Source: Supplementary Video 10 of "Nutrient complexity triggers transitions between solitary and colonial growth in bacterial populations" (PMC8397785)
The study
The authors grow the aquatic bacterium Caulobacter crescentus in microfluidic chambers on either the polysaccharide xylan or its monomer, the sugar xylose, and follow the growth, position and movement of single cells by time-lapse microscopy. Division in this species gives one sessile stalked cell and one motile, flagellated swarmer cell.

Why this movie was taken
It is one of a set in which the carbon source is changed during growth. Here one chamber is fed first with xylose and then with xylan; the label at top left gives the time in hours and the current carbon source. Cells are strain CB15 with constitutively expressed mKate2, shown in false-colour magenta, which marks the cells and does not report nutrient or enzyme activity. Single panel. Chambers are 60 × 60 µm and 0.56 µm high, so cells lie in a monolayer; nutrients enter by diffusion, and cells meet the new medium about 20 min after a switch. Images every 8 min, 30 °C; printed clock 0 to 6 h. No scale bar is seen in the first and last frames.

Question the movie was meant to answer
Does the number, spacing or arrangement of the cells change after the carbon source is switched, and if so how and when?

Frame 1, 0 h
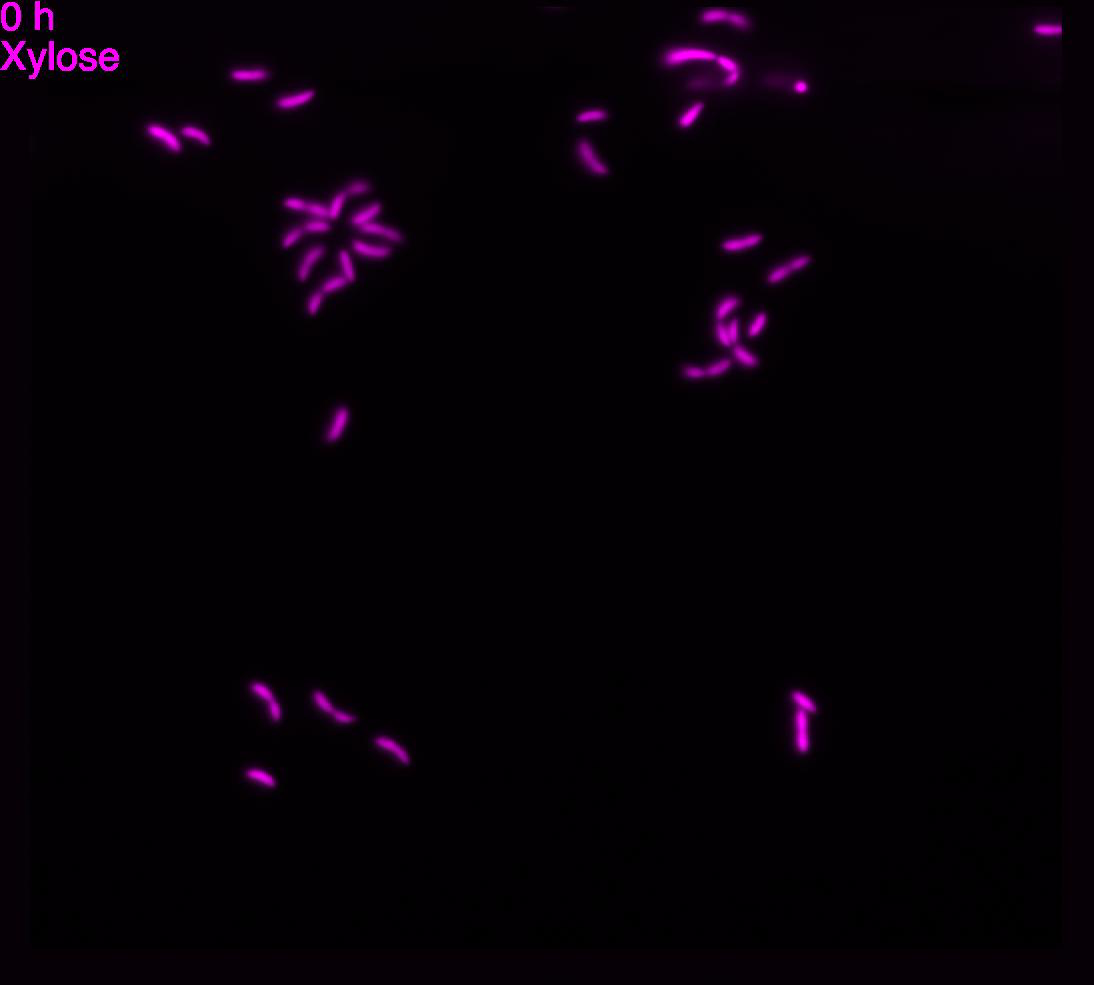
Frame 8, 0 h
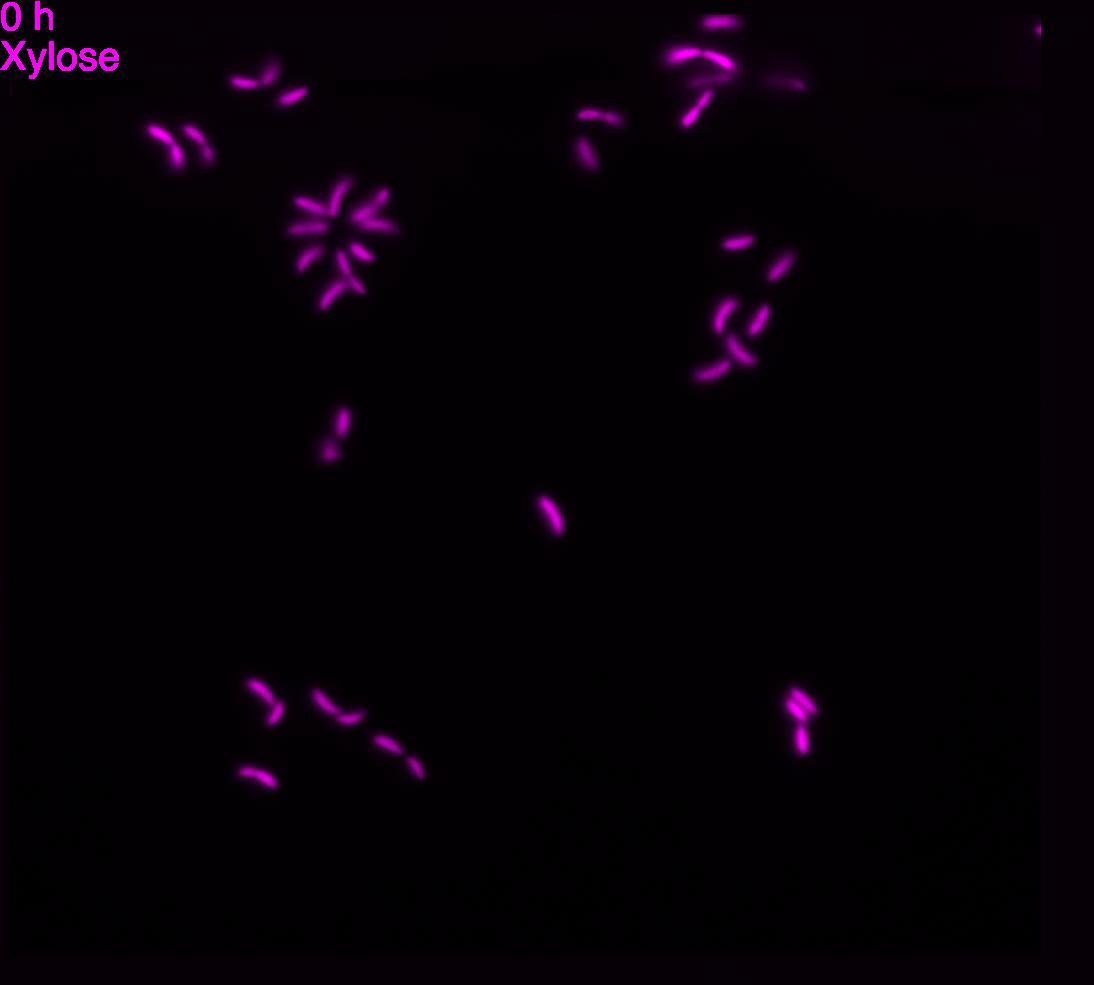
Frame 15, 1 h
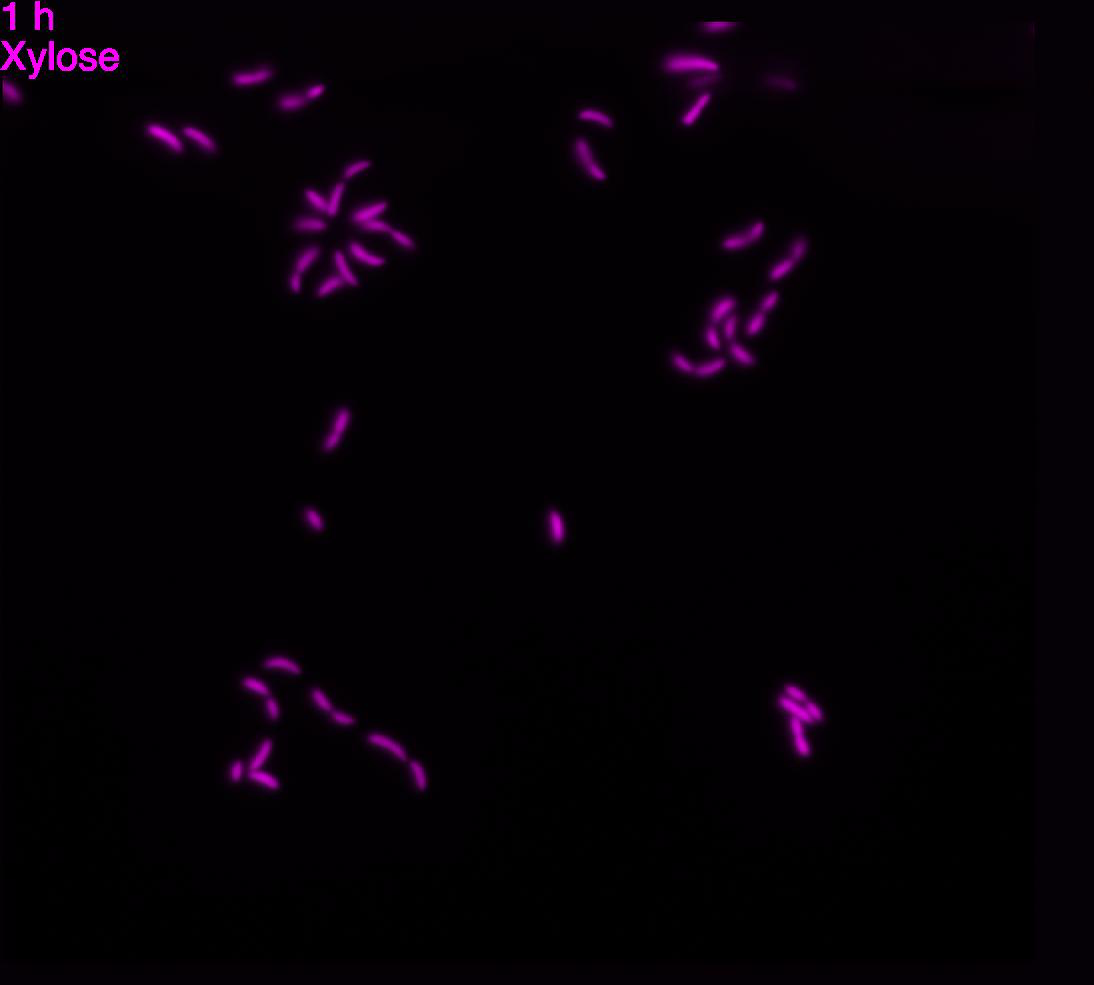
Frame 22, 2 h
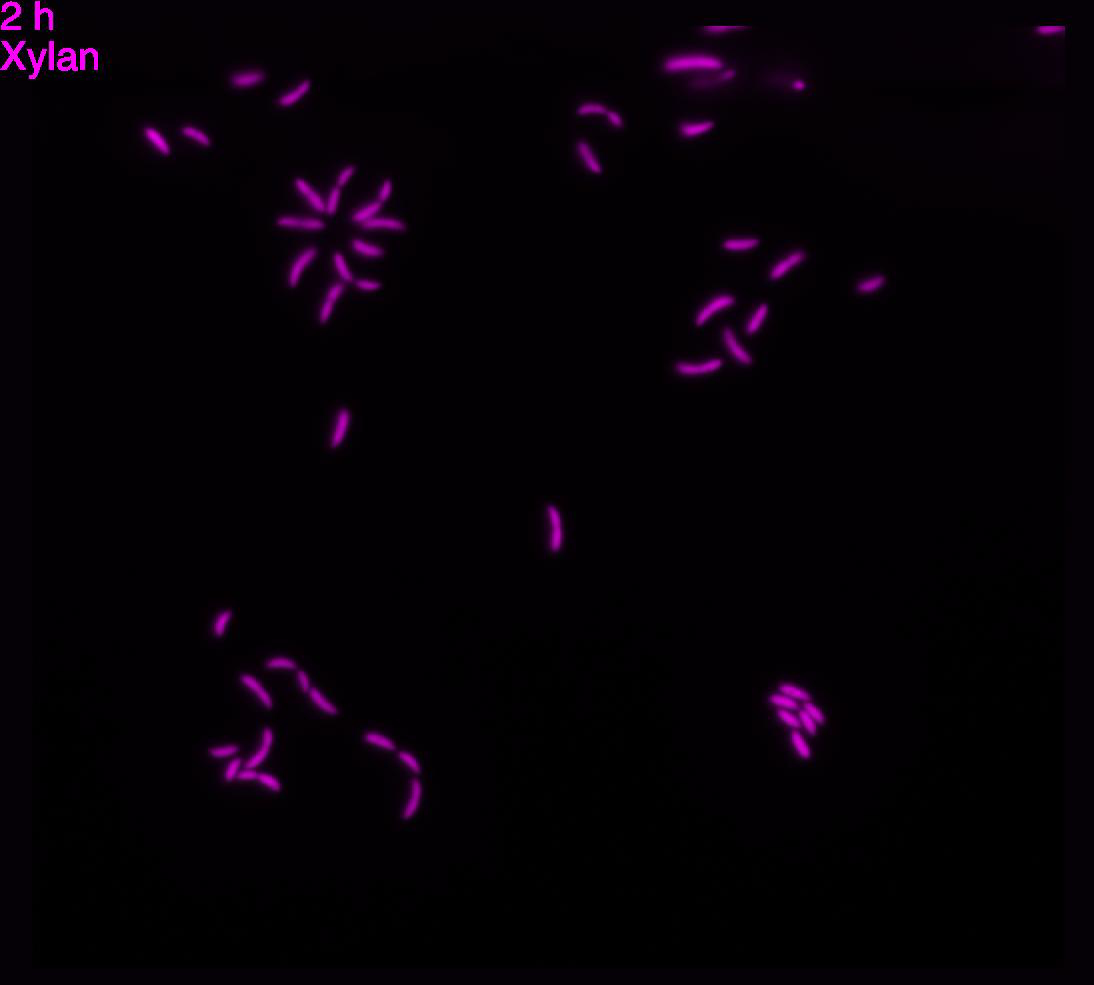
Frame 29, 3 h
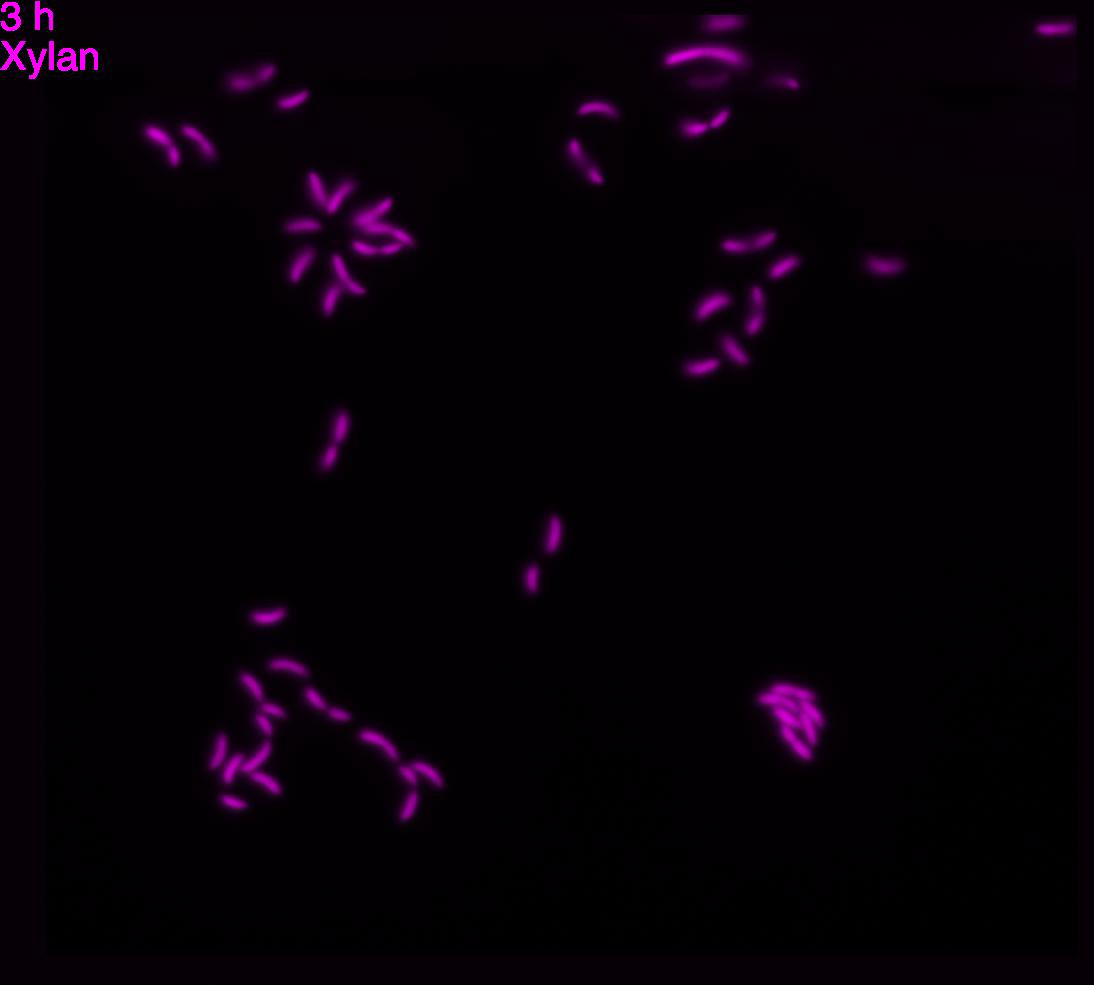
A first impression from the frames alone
Sparse cells far apart appear to divide in step, through the change of food. Seen: the rosette and right-hand group swell with pinched pairs and shrink together. Both are full around frames 13-15, 25-26, 36-38 and 46-49, and thinner around 17-20, 29-32, 40-43 and 50-54. The central cell loses a half at about the same times (14-15, 25-26, 37-38, 48-49). The rhythm is about 11-12 frames, near 90 min, with no obvious phase jump at the switch. The notes treat each rise and fall separately. Known: a stalked mother re-enters the cycle directly and can keep a fairly regular cycle. Inference: cells may have attached as one cohort at loading and stayed in phase because their cycle is precise; a shared periodic cue is less likely but possible. Pulsed swarmer release would also bias counts taken at single times.

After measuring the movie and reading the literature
Regular mother cells only partly in step
Attached Caulobacter mother cells in one chamber kept dividing about every 90 minutes through the change of food, but 24 tracked mothers were not measurably in step; one group of six was roughly aligned, and most of eight other isolated cells divided out of phase with the central cell.

A stalked Caulobacter mother stays glued to the glass and sheds one swarmer after another. The first reader saw the rosette, a right-hand group and a central cell fill out and thin together every 90 minutes, and inferred a cohort that attached together and stayed in phase.

What the movie cannot test comes first: cause. Nothing is known of these cells before frame 1, and there is no flow or temperature log or synchronised-loading control.

I dated daughter departures for 24 mothers, with an automatic check on nine. The beat is real: 86 intervals average 91 minutes with 12% variation, and it runs through the switch with no large jump.

Being in step is not shown for the 24. Coherence is 0.25, within the random range (p=0.16); a simulated synchronous cohort gives 0.61. The rosette's nine mothers score 0.26 (p=0.57): their second-round departures run from frame 11 to 20, with five of nine at 15-18, enough to look thinner. Eight mothers the reader left out mostly divide at other times: only 7 of their 35 departures fall within two frames of the central cell's, against 20 of 34 in the rosette and 16 of 23 in the right group. Two of the eight do come into phase with the centre.

Several results go against my reading. The right group's six mothers are aligned (0.69, about p=0.03 after three groups), whichever cell is left out. The reader's 16 cells together reach p=0.03. Fixed windows from the reader's dates hold 71 of 96 departures (p=0.011), although those windows were picked after looking, and with a free window phase the excess is p=0.13. All-mother coherence touches p=0.05 at frames 34-40. Weak or local synchrony therefore remains possible; chamber-wide synchrony is unlikely.

Sustained synchrony appears in 0 of 2 testable movies. In Video 2 first divisions spread over frames 18-42; three mothers line up near frame 56, then disperse. In Video 12 four mothers are slower, irregular and out of step. Videos 5 and 8 could not be tested.

The paper's figure for this experiment, Fig 5, plots mean density only; Fig 2e draws lineages; no phase is discussed in the passages read. A 90-120 minute stalked-cell cycle is known. My reading is precise, mostly independent clocks, with six cells aligned by chance or shared history. Counts in small patches will ripple as swarmers leave, whatever the reason for the alignment.

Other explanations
1. Local cohort: the 6 right-group mothers settled close in time or share ancestry. About 17%, for that group only. For: R=0.69, robust to leaving out any one cell; decays with time as expected of a fading cohort. Against: modest significance after selection; R_a drifts off; no history before frame 1.
2. One cohort synchronised at loading, chamber-wide: about 4%. For: the aligned rosette/right/centre events and the window excess above. Against: R=0.25 against 0.61 for a simulated cohort, though four or more cycles could have blurred it if loading was long before frame 1; in Video 2 first divisions spread over frames 18-42 (5 mothers), about two cycles.
3. Shared periodic cue (flow, temperature, light): about 3%. Against: the other eight mothers in the same chamber mostly divide out of phase with the centre (7 of 35 near). Not directly tested; no log.
4. Reset by the food switch: about 3%. Against: right-group clustering is already R=0.79 at frame 12, before xylan; no large jump.
5. Image artefact: about 1% for single-cell events. No repeated frames; daughters are seen to leave. Group area is a weak proxy because a fixed threshold varies with focus and brightness.

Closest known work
Nearest, PMC2217572 (opened, keyword passages): a nascent stalked cell re-enters the cycle at once and yields a new swarmer 90-120 min later. Same: the period here, 91 min. Differs: a model of one cell, no comparison of phase between cells.
PMC11134071 (opened, passages): single stalked cells followed over generations in a microfluidic chamber, with a simulated asynchronous population; subject is size partitioning.
PMC11474046 (opened, passages): notes that holdfast-immobilised stalked progeny have been tracked in microfluidics.
PMC9822260 (abstract opening only): interdivision-time correlations between relatives.
PMC3018171 was not in the open collection, so untested.
What is left as new: nothing firm. An unexplained alignment of six mothers in one chamber; 8 searches found no report of spontaneous synchrony of attached Caulobacter mothers.

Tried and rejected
Group-area correlation: rosette-right r=0.46 (circular-shift p=0.08), rosette-centre 0.57 (p=0.02), right-centre 0.18, rosette-lone -0.20, right-lone 0.30, centre-lone -0.34. Six pairs, autocorrelated areas, weak proxy.
Spatial test: near pairs (51, <30 sheet px) mean cosine 0.09 to -0.02, p 0.11-0.92; far pairs p 0.13-0.50.
Corrected from my first draft: I had said the other eight mothers all sit a third to two thirds of a cycle from the centre; two of them do not.
Not scored: the two packed lower clusters, and rosette cell 3 after frame 19 (daughter stays attached). Automatic tracking failed for touching cells A and B in Video 2. A check displayed another folder by mistake; not used. One unblinded scorer.

